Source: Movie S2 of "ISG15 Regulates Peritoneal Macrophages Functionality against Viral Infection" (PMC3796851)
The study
The authors compare primary cells from normal mice (ISG15+/+) and mice lacking ISG15 (ISG15−/−), a small ubiquitin-like protein induced by interferon. They infect fibroblasts and macrophages with vaccinia virus (VACV) and test what ISG15 does in each cell type.

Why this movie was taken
It is part of the first description of how infected macrophages look. It shows living ISG15−/− mouse peritoneal macrophages in culture after VACV infection; Movie S1 is the matching ISG15+/+ film. One panel, grey transmitted light, no fluorescent marker, so virus is not visible directly. The paper scores cytopathic effect (CPE, visible virus-induced damage) by cell rounding and altered cell shape. The caption says filming ran from 8 to 9 h post-infection; the printed clock (time of day) runs from 15:52:22 to 17:20:40, about 88 min, in 42 frames (about 2 min apart if evenly spaced). The virus dose for this film is not stated. Scale bar 75 µm.

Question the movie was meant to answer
Do infected macrophages lacking ISG15 change shape, round up or show other visible damage during this period, or not?

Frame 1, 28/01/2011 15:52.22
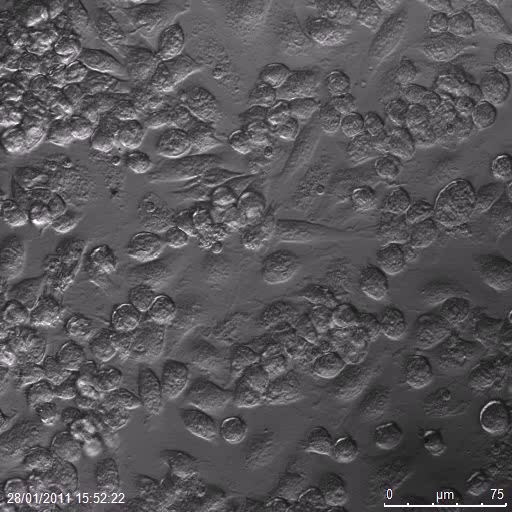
These are primary mouse peritoneal macrophages, phagocytes that grip the substrate through integrins and reshape a cortical actin network to spread, crawl and engulf. Interferon normally makes them produce ISG15, which is coupled to other proteins (ISGylation) or released; these cells cannot make it. Vaccinia replicates in the cytoplasm, and in permissive cells its proteins disturb actin and adhesion, so cells contract and round up. By 8 h, other work would place a productive infection in its late gene phase, although macrophages often support this virus poorly. The film asks whether loss of ISG15 leaves macrophages open to that damage.

At the start the population is mixed in shape. Many cells are rounded, about 15–18 µm across, and piled in clusters, while others lie flat, or are spindle-shaped with tapered ends, so substantial adhesion and cytoskeletal tension persist. Most have smooth, continuous outlines and granular interiors, suggesting intact membranes. A few look coarsely granular or knobbly, and one isolated cell is small and shrunken; these are possibly dying.

Rounding here cannot yet be called CPE: freshly attached or crowded macrophages are often round, and one frame shows neither their earlier shape nor which cells are infected. The informative test is whether spread cells now retract, round or bleb.

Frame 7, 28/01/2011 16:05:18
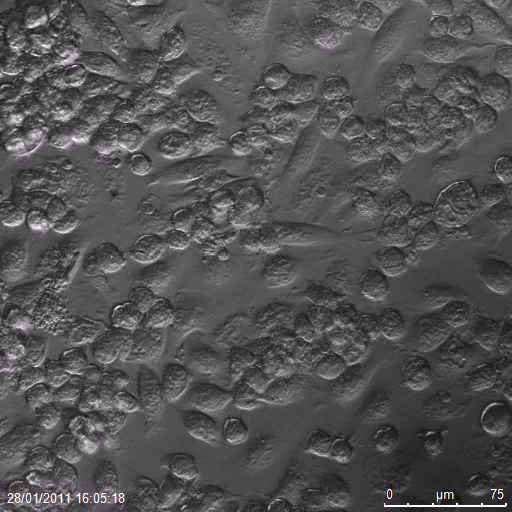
Most of these macrophages keep working adhesions and an active actin cortex over these 13 minutes, while one cell is breaking down. The large flat and spindle-shaped cells hold their outlines and tapered ends, so there is no wave of retraction. Beside the left-hand cluster, a small round cell flattens into a tapered shape, and a round neighbour nearby broadens and elongates. Rounding is therefore reversible in at least some cells, which weakens it as a sign of CPE here. Loosely attached cells in the clumps also shift over one another.

The exception lies next to a cell that was already coarsely granular. Within about 10 minutes, it loses its fairly coherent outline and becomes a mass of coarse beads. This pace and texture suggest blebbing or vacuolation with cortical collapse, probably the start of death. Virus could be the cause, but so could culture stress or bystander death; without a marker or uninfected control, one cell cannot decide it.

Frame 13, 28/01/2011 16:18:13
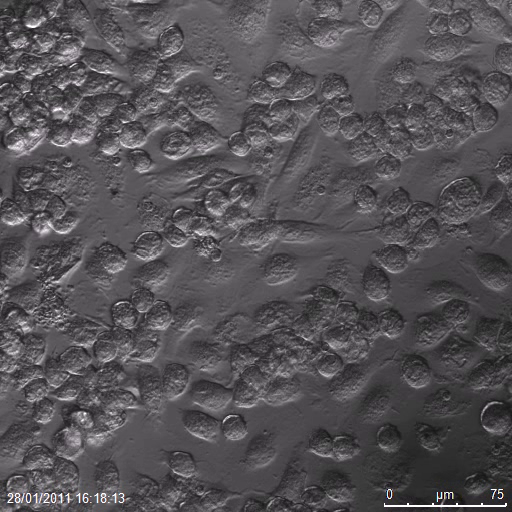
Individual macrophages keep remodelling in both directions, with no coordinated rounding across the population, but one cell begins a sharper change that may be death. At the upper left edge of the right-hand cluster, a teardrop-shaped cell holds a crisp outline until 16:16 and by 16:18 has lost much of it, its body turning evenly granular. Such a quick loss of outline without any shrinkage could mean membrane failure, though a change in cell height would also soften it.

Next to the left-hand trio, a flat, straight-edged cell pulls in to a smaller, rounder outline, while the trio's lobed member smooths to an oval within about two minutes and then turns bumpy and rounds again. This probably reflects fluctuating cortical actomyosin tension. That is how early CPE could look, but ordinary motility can do the same.

Elsewhere, cells do the opposite: a round cell right of centre becomes teardrop-shaped, and the large ovoid cell near the right margin puts out a tapered process. The small shrunken cell at lower right broadens, so the earlier suggestion that it may be dying is weakened. Long spindle cells keep their anchored ends.

The beaded cell on the left has not recovered, which fits continuing degeneration. Its coarsely granular neighbour persists without similarly collapsing, and the cause remains unresolved.

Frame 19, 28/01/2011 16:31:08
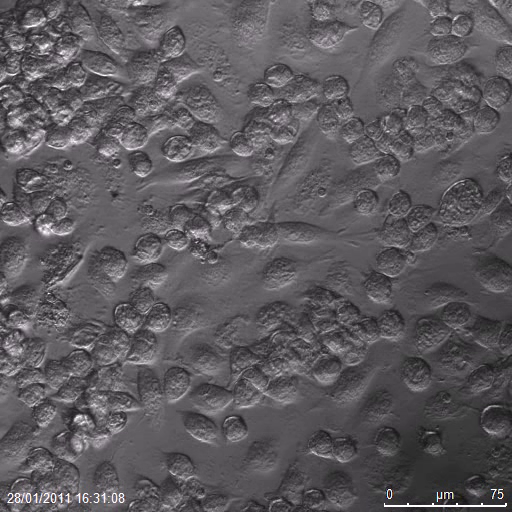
Most macrophages still have contractile, adhesive cortices and reversible shapes, but the cell that was losing its outline at the edge of the right-hand cluster does not recover it. By 16:22 its crisp border has gone, leaving a faint, lobed granular body in place that does not re-form its teardrop shape by 16:31. Loss of relief within a few minutes, without blebbing or retraction, fits lytic death with membrane rupture better than ordinary spreading, although without a permeability dye this stays a guess.

Elsewhere, changes go both ways. The teardrop-shaped cell right of centre has shortened and rounded again, and the large ovoid cell near the right margin has lost much of its tapered process. The cell near the top edge keeps a drawn-out tip, and the long spindle cells remain extended and anchored. This suggests local cycles of protrusion and actomyosin contraction more than progressive loss of adhesion.

The small cell at lower right contracts again into a compact body with short, pointed projections, which suggests an active cortex more than a dying one. The beaded left-hand cell stays compact and fragmented-looking, while its coarsely granular neighbour persists. A knobbly cell beside the central cluster also becomes more compact. The damaged cells are scattered, with no front spreading between neighbours; infection cannot be assigned to any of them.

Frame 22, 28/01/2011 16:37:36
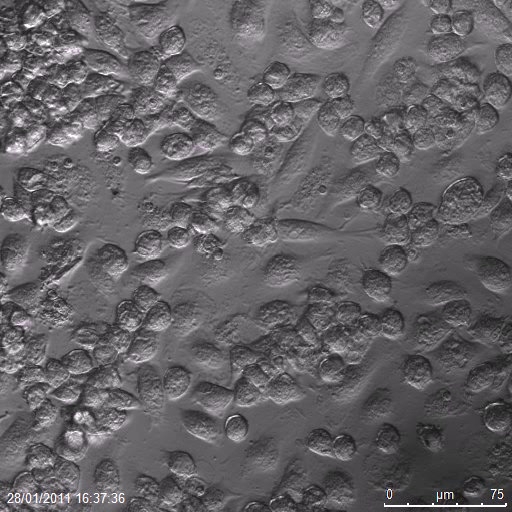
Local shape changes continue without synchronized rounding, but one well-spread macrophage now starts to contract. At the top edge, left of the tapered cell, a flat granular cell with no visible rim thickens into a domed body and gains a defined edge over these six minutes. This is probably actomyosin contraction outweighing adhesion, and it is the kind of change scored as early CPE; one cell cannot separate that from ordinary retraction.

Other cells show smaller changes. The tapered cell near the top edge withdraws its drawn-out tip and becomes rounder, while a broad cell near the right margin becomes more tapered. The long spindle cell beside the central cluster keeps its extended process, showing that adhesion and cytoskeletal support persist there.

The knobbly cell by that cluster remains abnormal: its compact, coarse granular mass opens into more distinct rounded beads, so its earlier compaction did not last. This probably reflects blebbing or fragmentation, although vacuolation remains possible. The beaded left-hand cell shows no recovery, and the small lower-right cell broadens again but stays ragged. Injury therefore persists in a few cells, without visible spread; its viral origin remains unproven.

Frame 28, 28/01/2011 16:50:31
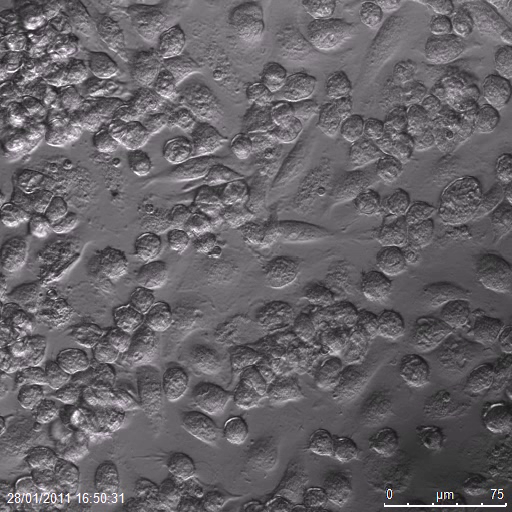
One more macrophage develops an abnormal surface during this interval and another keeps contracting, but the population still does not round up together. Left of centre, a smooth-edged cell with a flatter skirt turns rough and knobbly within about 4–6 minutes and stays that way. Its cortex is probably blebbing or ruffling; it has not fragmented, so this could be early injury or strong surface activity. At the top edge, the domed cell that had been flat continues to round: its border sharpens on the upper and right sides, so its contraction has not reversed in the 19 minutes since it was flat.

The knobbly cell beside the central cluster moves the other way: its loose beads draw together into a more coherent oval with one small bead beside it. That weakens the earlier suggestion of irreversible fragmentation and favours partly reversible blebbing, although death remains possible. The small lower-right cell also becomes rounder and less ragged, while the beaded left-hand cell shows no recovery.

Elsewhere, a cell near the right margin loses its taper as the tapered cell near the top edge broadens and draws out again. Long spindle cells persist, so adhesion is not failing generally.

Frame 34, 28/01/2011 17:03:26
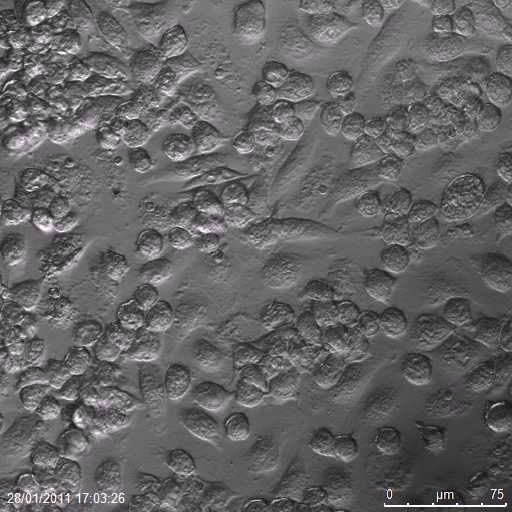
Some macrophages spread and polarise over these 13 minutes while at least one goes on rounding, so the population moves in both directions. The compact cell below the central spindle loses its sharp lower edge by about 16:55 and becomes a lower, less bounded shape while keeping its granular body. Beside the central cluster, a spindle-shaped cell draws out finer tips, while a large cell at the top edge extends a new taper. These changes probably reflect actin-driven protrusion with fresh adhesion. An arched cell near the right margin looks thin only in the final frame, too briefly to read as spreading or death.

The opposite change continues at the top edge, where the contracting cell becomes a compact block with a nearly complete border. It started flat and has not re-spread, so here the balance has tipped towards tension and loss of adhesion, as early CPE or as simple retraction.

The cell that turned knobbly left of centre becomes more ragged, with short spikes along its edge, making a passing ruffle less likely, though it remains attached. The small lower-right cell regains a pointed projection, so its smoothing was temporary. The beaded left-hand cell shows no recovery. Beside the central cluster, the recovered cell stays coherent while its small beads sit apart, possibly shed fragments.

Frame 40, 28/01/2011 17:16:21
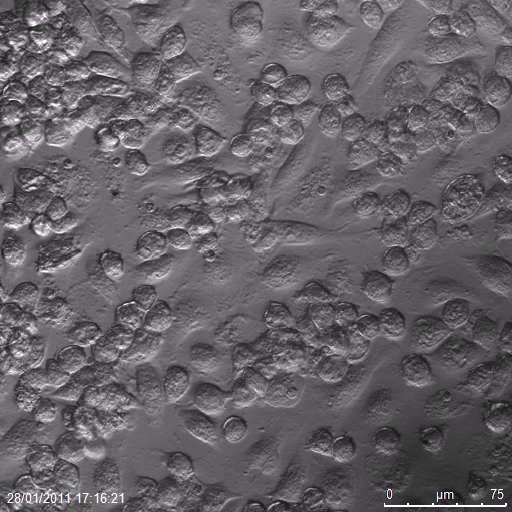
Two macrophages undergo abrupt changes that look more like lytic death than spreading, while most of the population does not round up. Below the upper-left clump, a sharply outlined round cell loses its border between 17:07 and 17:10 and becomes a broad, faint sheet around a round body, probably the nucleus; it stays that way. At the lower edge of the large central clump, an angular cell swells within two minutes into a pale disc with a smooth clear rim and a rounded vesicle or nucleus inside. In other macrophages, pyroptosis produces balloon-like membrane protrusions and a rounded nucleus at membrane rupture [PMC6294780], and flattened cytoplasm that stays attached [PMC5752838]. Necrosis by another route could look the same, and no dye confirms rupture.

A third cell, round and smooth at the left edge of the lower-left clump, becomes coarsely beaded by 17:12 and stays so, probably by blebbing.

Other cells contract. The top-edge cell that began flat is now compact and fully outlined. The knobbly cell left of centre pulls into a smaller oval that still carries spikes, so this is contraction more than recovery. The fine-tipped spindle beside the upper central cluster loses its extended shape as that cluster rearranges, while the longer spindle below keeps its process. The small lower-right cell withdraws its projections. The coarsely granular left-hand cell persists, and the new damage is scattered, with no spreading front.

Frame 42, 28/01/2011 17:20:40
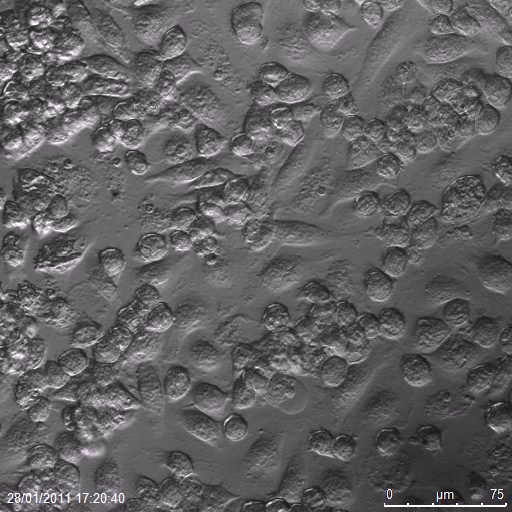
The macrophage at the lower edge of the large central clump goes on ballooning to the end of the film. Its clear, smooth rim moves outward about 5 µm in four minutes while the granular contents stay gathered on one side. A lamella would be thin, uneven and pulled along the substrate; an empty rounded dome suggests membrane lifting off a failing cortex under osmotic pressure, probably lytic death. The flattened cell below the upper-left clump has not changed back.

Next to the coarsely granular left-hand cell, a neighbour that had just rounded becomes beaded within the last two minutes. This is probably blebbing, but the film ends before showing recovery or death. The beaded cell in the lower-left clump stays beaded.

Other cells remain active. Beside the upper central cluster, two tapered cells regain distinct spindle outlines. The rounded body at the base of the long spindle becomes more compact while the process stays extended. The knobbly cell left of centre smooths as it finishes contracting into an oval about 16 µm across, so its surface settles but it ends rounder than it began.

Over these 88 minutes, ISG15-deficient macrophages show frequent reversible remodelling, a few cells that round without re-spreading, and scattered abrupt damage that comes mostly late, without population-wide rounding. Without infection markers or controls, this cannot establish protection, absence of infection or an effect of ISG15 loss.

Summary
These peritoneal macrophages balance integrin adhesion and actin protrusion, which spread them, against cortical actomyosin tension, which rounds them. Vaccinia can disturb that balance, and these cells cannot make ISG15 in response to interferon. At 15:52 the population was already mixed: round cells in clusters, plus flat and spindle-shaped cells. From 16:05 to 17:20 many cells rounded, tapered and spread in both directions, while long spindles stayed anchored beside the central cluster.

Some changes did not reverse. A flat cell at the top edge began to dome after 16:31 and was compact and fully outlined by the end. The cell left of centre that turned knobbly around 16:46 was smooth at 17:20, but had also contracted.

A few cells were damaged abruptly. One left-hand cell became a mass of beads by 16:05 and did not recover. One cell at the right-hand cluster lost its outline from 16:18. Between 17:07 and 17:16 a cell below the upper-left clump collapsed to a faint sheet, one in the lower-left clump beaded, and one at the lower edge of the central clump ballooned. A left-hand neighbour beaded in the last two minutes.

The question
Partly. Individual ISG15−/− macrophages change shape, a few round progressively and several show visible damage, but the population does not round up together. Comparing 15:52, 16:37 and 17:20 shows round and spread cells coexisting throughout, with long spindles still extended. Damage is clearest at 16:05 (beaded left-hand cell), 17:16 (flattened and ballooning cells) and 17:20 (newly beaded neighbour). Counting rounding alone would miss the abrupt losses.

The matched ISG15+/+ film also shows spread cells persisting and one swollen round cell collapsing to ragged granules between 17:03 and 17:05. Such collapse is therefore not peculiar to the mutant; the fields differ too much in density, and the events are too few, to compare rates.

The movie cannot show whether virus caused any of this, whether rounding at the start was already CPE, or what ISG15 loss contributes. That needs infection markers, uninfected cells, earlier frames and many fields.

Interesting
1. Abrupt flattening and ballooning (17:10, 17:16–17:20) look lytic. In other work, macrophage pyroptosis gives balloon-like protrusions and nuclear rounding [PMC6294780] with flattened cytoplasm [PMC5752838], and infected ISG15−/− peritoneal macrophages were reported deficient in apoptosis, with less PARP-1 cleavage and caspase activity [PMC5659798]. I am fairly confident of lysis in the ballooning cell, less so of the route. Similar flat cells with a small round body, present from 15:52, may be older corpses. Propidium iodide, LDH release, and caspase-1 or RIPK3 inhibition would test it.

2. Beading is partly reversible: the knobbly cell beside the central cluster gathered its beads into one body by 16:50, while the beaded left-hand cell never recovered. It could be contractile blebbing, which vaccinia induces in other cells through its F11 protein and ROCK [PMC5425256], or ordinary ruffling. A membrane dye, a fluorescent late-gene reporter virus and ROCK or myosin inhibitors would separate these.

3. The very large cell right of centre, nearly 30 µm long, is coarse inside from the start, and its coarseness does not clearly increase. It could be multinucleated, vacuolated or filled with engulfed material; confidence is low. Nuclear, lysosomal and viral-factory staining, with mock-infected controls, would distinguish these.

